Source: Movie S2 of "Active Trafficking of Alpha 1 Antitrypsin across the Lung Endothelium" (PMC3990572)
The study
A1AT is a protease inhibitor made in the liver and carried in blood. Lung endothelial cells do not make it but take it up by endocytosis. The authors ask what happens to it afterwards, using cultured cells, transwells and intravital imaging in mice.

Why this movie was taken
To follow A1AT inside living cultured lung endothelial cells (the paper's cultures are primary rat lung microvascular cells). Green is human A1AT labelled with Alexa Fluor 488, given to the cells and then washed out before filming. Red is, according to the text, the vital dye Lysotracker Red (lysosomes); a companion movie uses a red Golgi dye, and the movie's own caption does not name the dye, so this is not fully certain. Orange or yellow means red and green overlap in the image. Single panel, 11 frames, no printed clock or scale bar. The text describes 10 min of tracking, but the methods give one image every 3 min for 2 h, so the frame interval is uncertain.

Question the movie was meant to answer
Where is the internalised A1AT relative to the red-labelled organelles, and does this change over time?

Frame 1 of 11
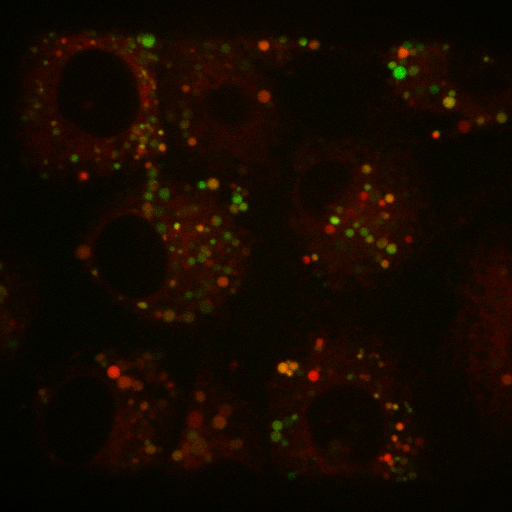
These lung endothelial cells have taken up A1AT and sorted it into many separate membrane-bound compartments, which differ in how much red dye they share. Endothelial cells line vessels and take up plasma proteins by endocytosis. From early endosomes, cargo can recycle, cross the cell for release on the far side, or pass through acidifying late endosomes to lysosomes for degradation. Because free A1AT was washed out, the movie follows a pulse already inside, asking whether it moves into or away from the dye-labelled organelles.

The A1AT sits in discrete round vesicles gathered in the cytoplasm beside unlabelled nuclei, often on one side, with little diffuse A1AT signal, so most of it appears enclosed. Some vesicles carry almost only A1AT, some only the dye, and many both in varying ratios, with neighbouring cells differing too. This fits cargo spread along several stages of the pathway. Separate round dye-filled bodies suit Lysotracker in acidic endolysosomes, but the companion movie, meant to show the other dye, also has scattered round bodies rather than a Golgi ribbon, so shape cannot settle the dye's identity. Lysotracker would report acidity, so late endosomes could label and neutral storage lysosomes would not (PMC5026700). Overlap in one frame cannot show direction: mixed vesicles may be filling, emptying, or merely stacked within the optical section.

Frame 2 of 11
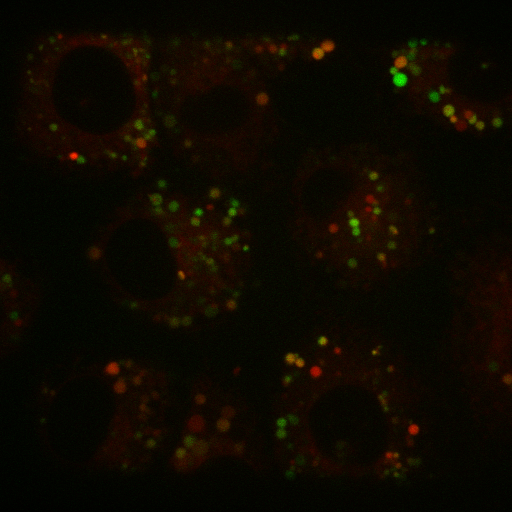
The endolysosomal system is rearranging within each cell while A1AT stays packaged in vesicles. Many small vesicles have shifted enough between frames that they can't be matched one to one, notably in the cell with the densest cluster beside its nucleus. Several larger ones move little: the brightest A1AT vesicle in the upper right cell, the big dye-rich bodies in the lower cells, and the mixed cluster above a lower nucleus. Small endosomes typically travel along microtubules by dynein and kinesin, and larger, later compartments move less, which probably explains the difference, though vesicles also drift through the optical section.

Those traceable vesicles keep their identity: the bright A1AT vesicle gains no dye, and the mixed cluster keeps both signals. In the upper right cell a large dye-rich mixed vesicle has drawn closer to the bright A1AT vesicle, though a gap remains. The dye looks weaker everywhere, haze included, but the dark background weakens with it, because each frame is displayed relative to its own brightest spot. Relative to that background the dye has not faded, so neither bleaching nor cargo leaving needs to be invoked.

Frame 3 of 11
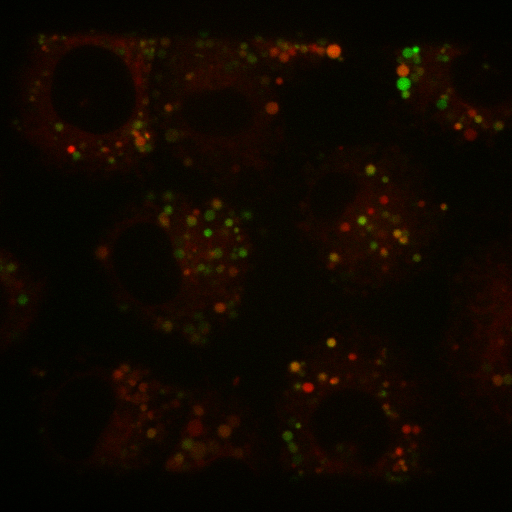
The large A1AT vesicle in the upper right cell has now met its dye-rich neighbour, after the two drew together over the previous frames, yet the contact is not mixing their contents. Neither has taken on the other's signal. Lysosomes can fuse with late endosomes or exchange contents through brief contacts (PMC5026700), but this pair shows neither.

In the cell below, three dye-rich bodies persist while smaller A1AT vesicles rearrange. The bright touching A1AT pair there is replaced by one vesicle, probably because its partner moved off or left the plane.

Many vesicles look more dye-rich than before, and the cytoplasmic haze looks brighter. The dark background brightens in step, so this is the display range changing between frames rather than acidification or delivery to late endosomes. Once that is allowed for, the traceable vesicles hold their balance of A1AT and dye, and no net shift of A1AT is evident.

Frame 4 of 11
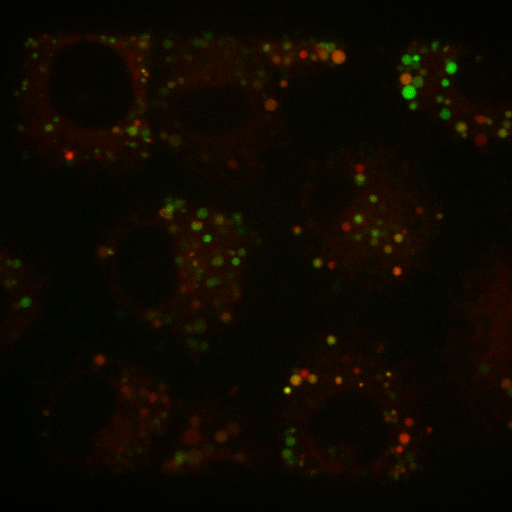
The A1AT pool in the upper right cell still includes vesicles with little dye, so this cargo has not been swept wholesale into the labelled compartments. Two bright, A1AT-dominant vesicles now sit on the nuclear side of its cytoplasm, where only dim ones were visible before. With free A1AT washed out, they are probably existing endosomes carried or focused into the plane rather than fresh uptake. The large A1AT vesicle and its dye-rich neighbour stay in contact yet remain distinct, which strengthens the case that they are not exchanging bulk contents.

In the lower right cell, an isolated mixed vesicle above the nucleus stays nearly in place. It looks less dye-rich than before, but so does the whole field in this frame, and its dye share is essentially unchanged relative to the background. If the dye is Lysotracker, there is thus no sign that its lumen has lost acidity. Vesicles keep regrouping around the nuclei, with no consistent net direction and no A1AT release shown.

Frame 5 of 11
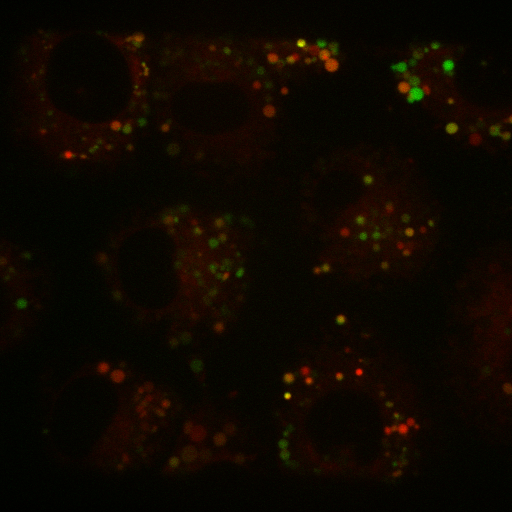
Individual vesicles are moving and meeting, but A1AT still shows no one-way passage into or out of the dye-labelled compartments. In the upper right cell, the large A1AT vesicle has shifted slightly and now touches a smaller A1AT vesicle, with dye-rich bodies on either side, yet it stays A1AT-dominant. A nearby A1AT structure has a tapered end, which could be a tubule forming, as in recycling endosomes, or simply two vesicles abutting.

In the lower right cell, dye-rich bodies beside the nucleus have gathered into a tighter cluster, probably through microtubule transport, while the A1AT-rich row on the opposite side keeps little dye. The isolated vesicle above that nucleus, if it is the same one, has moved outward with its mix of A1AT and dye unchanged. One of the bright nuclear-side A1AT vesicles noted last time is gone from the plane in the upper right cell, which does not establish release.

A round A1AT-rich vesicle has also appeared in the gap above the lower middle cell, on a faint strand of dye haze that is probably a thin cell process.

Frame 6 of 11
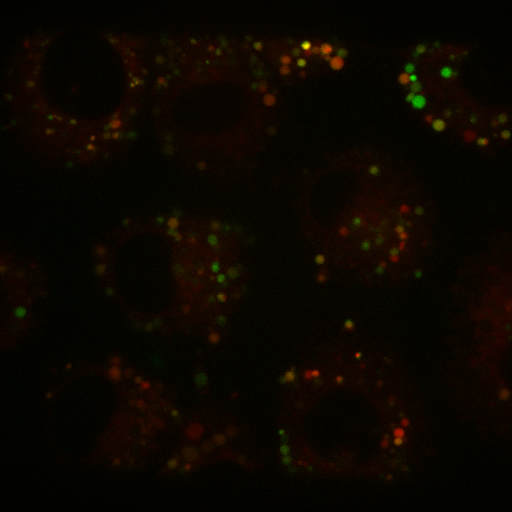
The large A1AT vesicle in the upper right cell has parted from its dye-rich neighbour, and both have kept their own contents. They now lie apart along the cell edge, with smaller A1AT vesicles between them, so three frames of contact ended without fusion or obvious bulk exchange. This is the clearest evidence so far that touching compartments here can stay separate. The tapered A1AT structure nearby is gone. A round vesicle and a small bright one now lie in that area, which fits abutting vesicles better than a lasting tubule, though a tubule could have retracted.

In the cell below, mixed and dye-rich vesicles now form a curved file, probably along a shared microtubule track, while A1AT-richer vesicles stay among them. The lower right cell keeps its A1AT-rich row opposite the dye-rich cluster. Its isolated outer vesicle shows A1AT and dye slightly offset, which could mean two docked vesicles or movement between channel scans. The A1AT-rich vesicle in the gap has moved toward the lower middle cell, unchanged in content. No net A1AT transfer is evident.

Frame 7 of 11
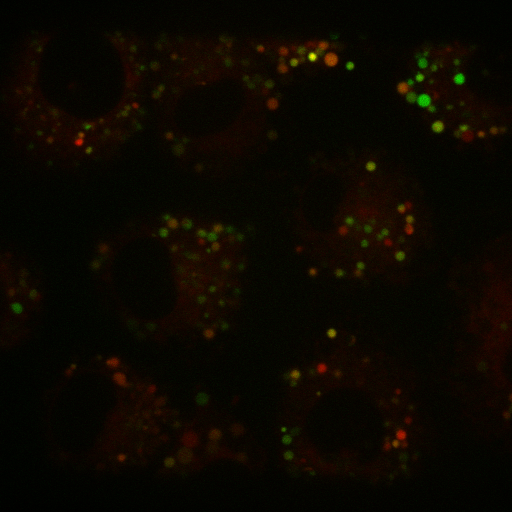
The cells keep regrouping their vesicles, but A1AT-rich and dye-rich compartments remain distinct populations. In the upper right cell, the large A1AT vesicle and the bright one nearer the nucleus both stay A1AT-dominant, while a dimmer A1AT vesicle already lying between the large one and the dye-rich body now touches both without visible mixing.

In the cell below, the curved file has broken into scattered pairs, so any shared track held those vesicles only briefly. In the lower right cell, the isolated outer vesicle has shifted, and its A1AT and dye now coincide in one round body. If it is the same vesicle, last frame's offset was more likely movement between channel scans than two docked vesicles. The A1AT-rich vesicle in the gap keeps running toward the lower middle cell, by more than its own diameter this time; so steady a course suggests motor-driven transport.

At the edge of the upper middle cell, an A1AT-rich vesicle now lies beyond the large dye-rich body. It is probably the dim one previously beside it, moved outward and into focus; that could precede exocytosis, but no release is visible.

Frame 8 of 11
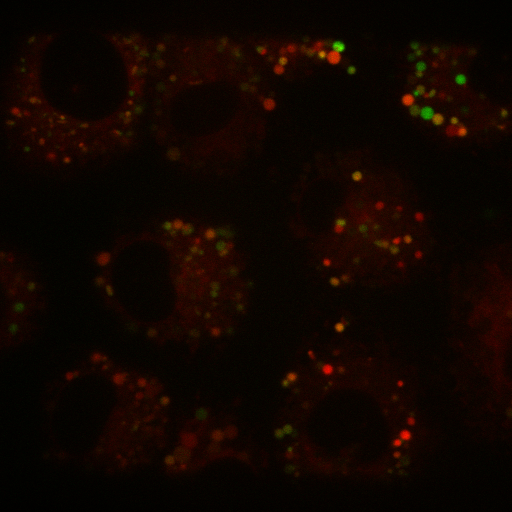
A1AT has not shifted into the dye-labelled organelles here, although the whole field suddenly looks richer in dye and poorer in A1AT. Each frame is displayed relative to its own brightest spots, and a very bright A1AT vesicle now in the upper middle cell dims all other A1AT on screen; the dark background changes in the same way. Relative to that background, traceable vesicles keep their contents, so there is no sign of synchronized delivery to lysosomes or of Alexa 488 bleaching.

In the upper right cell, the large A1AT vesicle gains no dye, even while abutting mixed vesicles on both sides. If the dye is Lysotracker, its lumen is probably not strongly acidic. In the lower right cell, the A1AT-rich row is down to a close pair with a fainter vesicle nearby, but the pair still holds much less dye than the cluster opposite. The A1AT-rich vesicle from the gap has reached the margin of the lower middle cell.

In the upper middle cell, the outermost A1AT vesicle persists, giving no sign of release. The bright A1AT vesicle lies against the large dye-rich body, probably carried or focused into the plane.

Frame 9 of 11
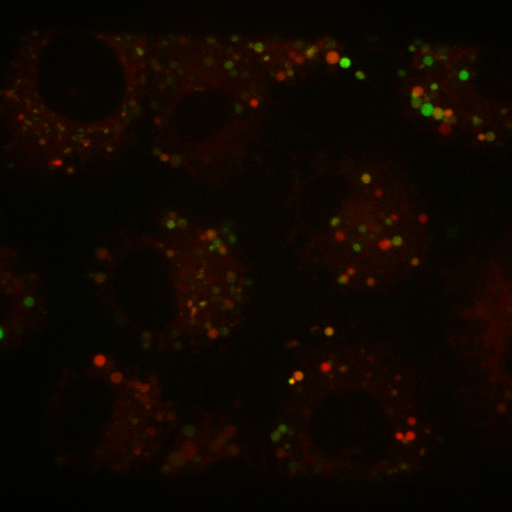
The A1AT-rich and dye-rich compartments meet and part without visibly pooling their contents, now in a second cell. In the cell below the upper right one, a mixed vesicle and a dye-rich vesicle that touched beside the nucleus have separated, and each keeps its own signal. In the upper middle cell, the bright A1AT vesicle has moved around the large dye-rich body to its outer side, still touching and still A1AT-dominant. It is probably tethered there or pulled along a nearby track. The outermost vesicle has shifted outward but persists, with slightly offset A1AT and dye, so no release is shown.

In the upper right cell, the large A1AT vesicle remains wedged in a row of mixed vesicles without dye gain. The A1AT-rich vesicle that has run into the lower middle cell since frame 5 has reached the edge of its large dye-rich body. It arrives with its contents unchanged, so this one inward run is visible, but delivery into the dye-labelled body is not. At the left edge, part of a very bright A1AT vesicle has come into view.

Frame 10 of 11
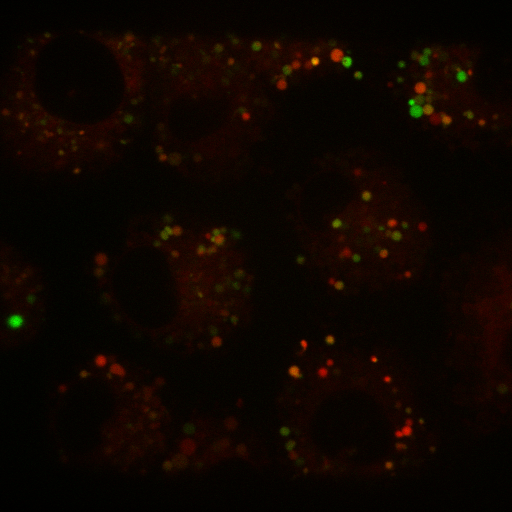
The large A1AT vesicle in the upper right cell has slid to the end of its row, toward the cell edge, and still shows no dye gain. A mixed vesicle remains against it, and a small bright A1AT vesicle now touches it. This is probably the small one that lay against the dye-rich body through the previous frames, so it seems to have left a dye-labelled neighbour for one of like content. That pair could be docking before endosomes fuse, but both outlines remain separate.

In the upper middle cell, the A1AT vesicle still abuts the large dye-rich body without gaining dye. The outermost vesicle has hardly moved and keeps its A1AT, again without release. In the cell below the upper right one, the touching A1AT-rich and dye-rich pair is no longer together, though too much has moved to match each partner.

In the lower middle cell, the A1AT-rich vesicle that ran inward has halted beside the large dye-rich body and stays distinct from it. At the left edge, the very bright A1AT vesicle has moved fully into view; this is probably transport, not new uptake. The lower right cell's A1AT-rich vesicles persist opposite the dye-rich cluster.

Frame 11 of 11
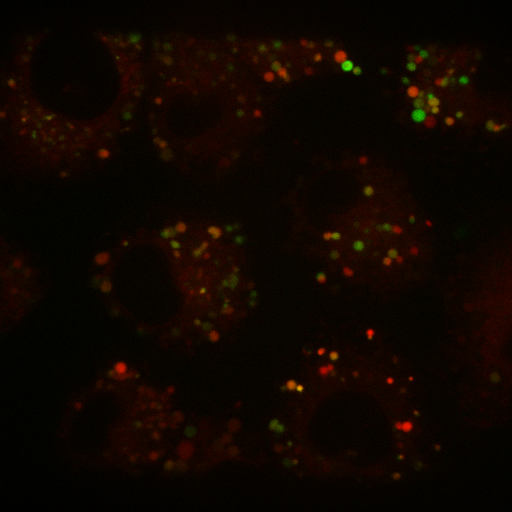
The endothelial cells end the movie with A1AT still divided between dye-poor and mixed vesicles, so the pulse has shown no net passage into or out of the labelled organelles. In the upper right cell, the large A1AT vesicle remains A1AT-dominant, now against another dye-rich body. Its small A1AT partner is no longer attached; a similar spot lies nearby among mixed vesicles, and the large vesicle has not obviously grown, which favours separation over fusion.

In the upper middle cell, the A1AT vesicle now bridges the dye-rich body and the outermost vesicle, and all three stay distinct. In the lower right cell, the two A1AT-rich vesicles press close together, possibly a docking step. In the lower middle cell, the A1AT-rich vesicle stays parked beside the dye-rich body without mixing.

The bright vesicle at the left edge has vanished, and so has a second A1AT vesicle followed there for many frames. Losing both at once fits movement out of the plane or field better than exocytosis, and no release is seen. Overall, the compartments are mobile but keep their contents; if the dye is Lysotracker, much A1AT remains outside strongly acidic compartments, though neutral storage lysosomes would also look dye-free (PMC5026700).

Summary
These endothelial cells hold an internalised A1AT pulse in many separate vesicles, probably endosomes and later compartments at different stages. Small vesicles regroup around the nuclei from frame to frame, probably by microtubule transport, while some larger ones can be followed. In frame 1, A1AT already lies in dye-poor and mixed vesicles, alongside dye-rich bodies. In the upper right cell, a large A1AT vesicle meets a dye-rich neighbour by frame 3, parts from it by frame 6, meets other mixed vesicles in frames 8–10, and stays A1AT-dominant to frame 11. In the upper middle cell, an A1AT vesicle abuts a large dye-rich body from frame 8 onward without clear mixing. An A1AT-rich vesicle runs inward through frames 5–9 to the edge of a dye-rich body in the lower middle cell and waits there unmixed. Field-wide swings between dye and A1AT (notably frames 2, 4 and 8) are display effects: each frame is scaled to its own brightest spots, and relative to the dark background the dye does not fade. With the interval uncertain, frames 1–11 span about 10 min at 1 min per frame, or 30 min at 3 min.

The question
The movie answers this partly. A1AT overlaps the dye in many vesicles but stays largely dye-poor in others, in both the first and last frames. Its position changes constantly, yet once the scaling is allowed for, neither the followed vesicles nor the whole population shows a steady shift into or out of the labelled organelles. The upper right vesicle (frames 1, 4, 6, 9, 11) and the upper middle pair (frames 9, 11) show this best. Slow or partial transfer could be missed because most vesicles cannot be tracked and leave the optical section. Release is not shown: in frame 11 two A1AT vesicles vanish together at the left edge, which suggests loss from the plane or field. The uncertain dye prevents a firm conclusion about lysosomes: the companion movie's dye also marks round bodies, and even Lysotracker misses neutral storage lysosomes (PMC5026700).

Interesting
1. Touching vesicles often part unmixed (frames 3–6, 8–9). Endosomes could be tethered without fusing, or lie stacked in projection. I am fairly sure that the tracked pairs stay distinct, less sure that membranes touch. Fast volumetric imaging with Rab7 or a tether marker would test this.

2. Cells differ in their A1AT-to-dye balance: the lower left cells stay dye-rich and A1AT-poor, the upper right cell A1AT-rich, in every frame. The pattern is clear, but it could reflect uptake, degradation, dye loading or focal height. Whole-cell z-stacks after timed pulses, with and without lysosomal protease inhibitors, would separate these.

3. The lower right cell keeps A1AT-rich vesicles on one side of its nucleus, mainly a close pair from frame 8, and dye-rich ones opposite. This could mean polarised sorting; the separation holds throughout, but I have only low to moderate confidence in its meaning, since it is one cell. Labelling microtubules, recycling endosomes (Rab11) and LAMP1, then disrupting microtubules, would test it.

